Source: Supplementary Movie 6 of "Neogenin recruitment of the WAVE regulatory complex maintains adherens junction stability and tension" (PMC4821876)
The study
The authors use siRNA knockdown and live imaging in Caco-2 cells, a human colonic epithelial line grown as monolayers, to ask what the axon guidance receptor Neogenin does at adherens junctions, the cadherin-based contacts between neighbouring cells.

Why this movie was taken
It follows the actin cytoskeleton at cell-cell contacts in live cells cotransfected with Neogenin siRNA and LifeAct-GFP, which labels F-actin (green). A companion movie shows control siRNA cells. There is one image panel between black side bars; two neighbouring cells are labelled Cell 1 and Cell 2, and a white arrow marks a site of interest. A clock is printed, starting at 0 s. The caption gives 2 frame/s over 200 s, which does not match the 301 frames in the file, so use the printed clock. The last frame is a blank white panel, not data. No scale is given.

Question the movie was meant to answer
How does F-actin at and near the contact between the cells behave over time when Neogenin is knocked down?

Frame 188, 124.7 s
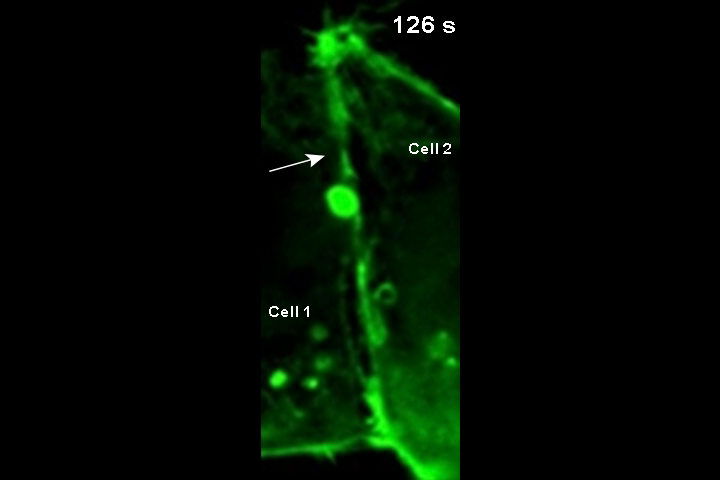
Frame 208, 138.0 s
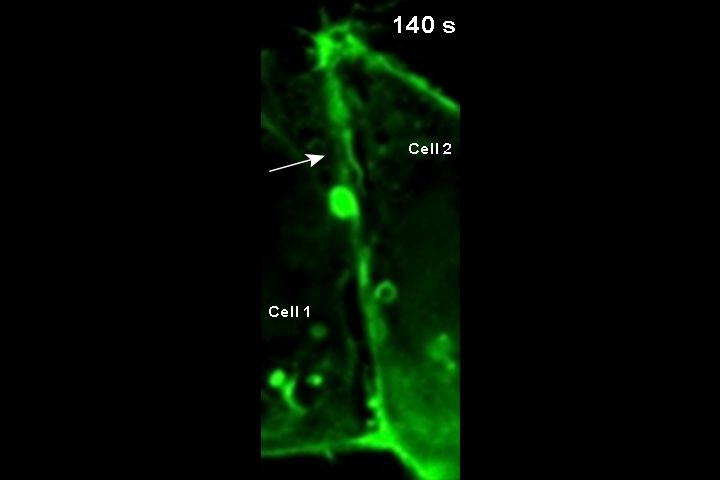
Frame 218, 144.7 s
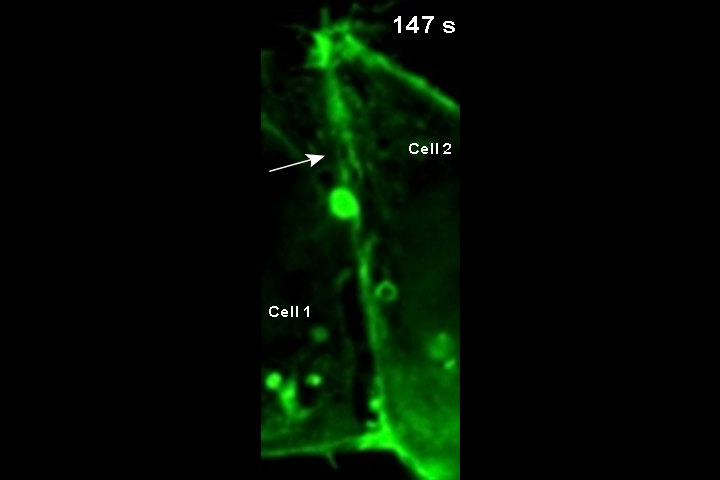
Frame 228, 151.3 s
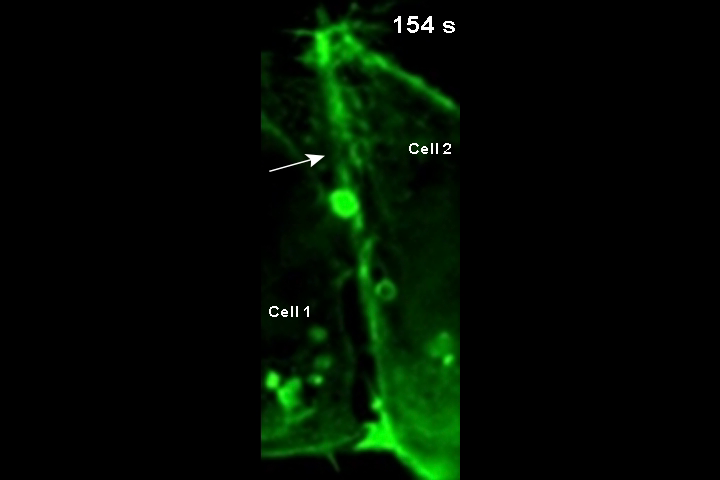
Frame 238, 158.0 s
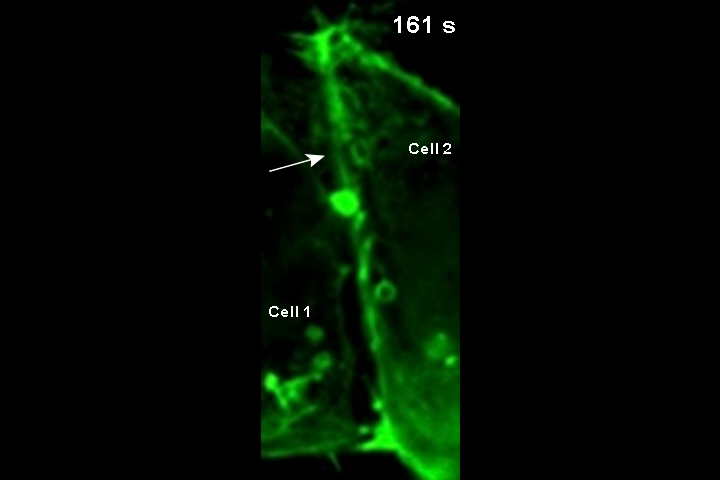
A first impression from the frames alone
The densest part of the actin coat travels round a vacuole-like body. Seen: in the last three clock images the brightest arc moves from the top of the body (189 s) to its upper shoulder nearest the junction (196 s) and then to its junction-facing side (203 s). Earlier, actin appears on the lower side away from the junction (126-140 s), thickens on the far side (147-154 s) and then spans the top (161-182 s), which is the same direction of travel. Known: actin can assemble transiently or as waves on phagosomes and mitochondria. Inference: a propagating assembly wave, or rotation of an asymmetrically coated body, could explain this better than random recoating. The notes report repeated coats but no direction. Earlier in the movie the sense is not the same, and several bodies may overlap.

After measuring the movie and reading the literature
A bright actin arc shifts around a ring
In the last three images of one movie, the brightest part of one actin ring inside a Neogenin-depleted gut cell shifts about 60-70 degrees in 14 seconds, but the longer journey around a single vacuole that the first reader described is not supported.

What cannot be tested comes first. This is one ring, in one movie, over three distinct images, in one optical plane and with no membrane marker. Nothing here can decide what the body is, whether its coat turns over or rotates, or whether Neogenin matters.

The first reader proposed that the densest actin on a vacuole-like body in Cell 1 travels round it in one direction from 126 to 203 s. The last part is real; the longer story is not supported.

Each image is repeated ten times, so time resolution is 7 s. In the last three images a clear ring is brightest at the top, then the shoulder, then the side facing the junction. Its direction goes 77, 44, 14 degrees, with both steps clockwise in 484 of 484 circle settings. The shoulder is brightest in the middle image while total ring signal is nearly constant. The panel does not shift, and masking the bright bead changes little. Five other rings gave 0 of 25 comparable runs, and random circles 17 of 6,751. Smaller ordered drifts do occur on other rings.

Before that, continuity breaks. A faint lower-left arc appears at 126-133 s, but from 140 to 182 s the direction stays within 155-170 degrees. At 133-140 s it turns counterclockwise, against the claim. The actin later read as spanning the top is mostly a bar towards a spot present since about 105 s. The dark interior fills before the ring appears, so the ring may be another body, or another height of the same one.

For the last 14 s the simplest account is local loss and gain of actin on one ring; this is inference. Rigid rotation is less likely: the far-side peak barely moves and the lower-right peak moves the other way, although whole-profile shifts fit fairly well. A wave cannot be told from successive assembly with two steps, and vertical movement is not excluded.

The paper uses this movie for thinning junctional filaments and shows junctional blebs and a fixed internal actin loop, not this shift. The control LifeAct movie shows no comparable coated body, so there was nothing to compare. Transient, uneven actin coats on internal vesicles are known, as are actin waves on mitochondria. What is left as new is one ordered 60-70 degree shift of unknown cause, worth a faster volumetric movie but not a claim.

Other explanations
1. Tilting or vertical movement of an unevenly coated ring or dome through the focal plane: about 25%. For: interior brightens 8 to 72 before the ring appears. Against: ring size and total signal are steady over the last three images. Not testable in one plane.
2. Propagating actin wave on a vacuole: about 12%. For: ordered steps, transient shoulder peak, rare on random circles (17 of 6,751). Against: two steps only; the same circle gives large counterclockwise runs as other objects cross it (46, 30 degrees at 14-28 s; 44, 48 at 126-140 s).
3. Rigid rotation of an unevenly coated body: about 6%. For: shifting the whole profile by -35 then -25 degrees gives cc 0.86 and 0.96. Against: the far-side peak moves only -10 then 0 degrees, and the lower-right peak moves the other way, 320, 335, 340.
4. Noise, drift, saturation or duplicated frames: about 7%. Duplication is real but only lowers the number of time points; panel shift is 0 px and the result survives all circle changes.
Identity of the body (untested): bleb in cross section, macropinosome-like vacuole or flat cortical ring. The paper's blebs sit on the junction; this ring's centre is about 71-74 px from it, no scale given. My first report said 50-60 px unmeasured; this replaces it.

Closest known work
Nearest opened: PMC8590015 (passages). LifeAct shows transient F-actin coats with gaps on new macropinosomes in RPE1 cells. Same: uneven, changing actin round a body. Differs: identified macropinosomes; no directional travel round the rim in the passages read. What is left as new is only the ordered 60-70 degree shift, seen once.
PMC11076292 (opened by passages): a cycling actin wave passes through HeLa mitochondria, with actin clouds breaking symmetry into comet tails. Differs: crosses the network, not round one body. Its reference list has Mitsushima 2010, 'Revolving movement of a dynamic cluster of actin filaments during mitosis'; not read (guessed id not available).
PMC2796722 (opened by passages): Dictyostelium phagosomes and vacuoles with actin coats and tails; propulsion, not circling.
PMC5927470 (opened by passages): F-actin patches around Coxiella vacuoles; infected cells, no circling in the passages read.
PMC7817837 (not opened; abstract): actin cortex reassembles in retracting blebs.
Recalled lead, not tested: repeated actin assembly on epithelial phagosomes (Yam and Theriot; guessed id not available).

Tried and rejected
Corrected from my first report: I said the far-side patch peaks at 180 degrees in every image to 189 s, citing a check. That sector began at 180, so the value was partly an edge effect. The bead-masked full-circle measure replaces it: 155-170 degrees at 140-182 s; the conclusion stands. I also attributed the early counterclockwise turn to the bright beads; masking the large far-side bead leaves it in place, so it comes from the other spot fading and the far-side patch growing.
Ring fitting as a continuous track: fitted centre jumps between objects.
Mixture test as proof of travel: weak.
Five other rings as controls: 0 of 25 triplets, median step 9.5 degrees, 4 of 30 single steps of 25 degrees or more; some fits are poor and most rings are smaller. Slow same-sense drifts do occur there, e.g. 105, 100, 93, 88, 72 on the top-right ring and 128 to 167 on the Cell 2 ring, so small ordered shifts are not special.
Literature searches found no direct match; they cover titles and abstracts only.

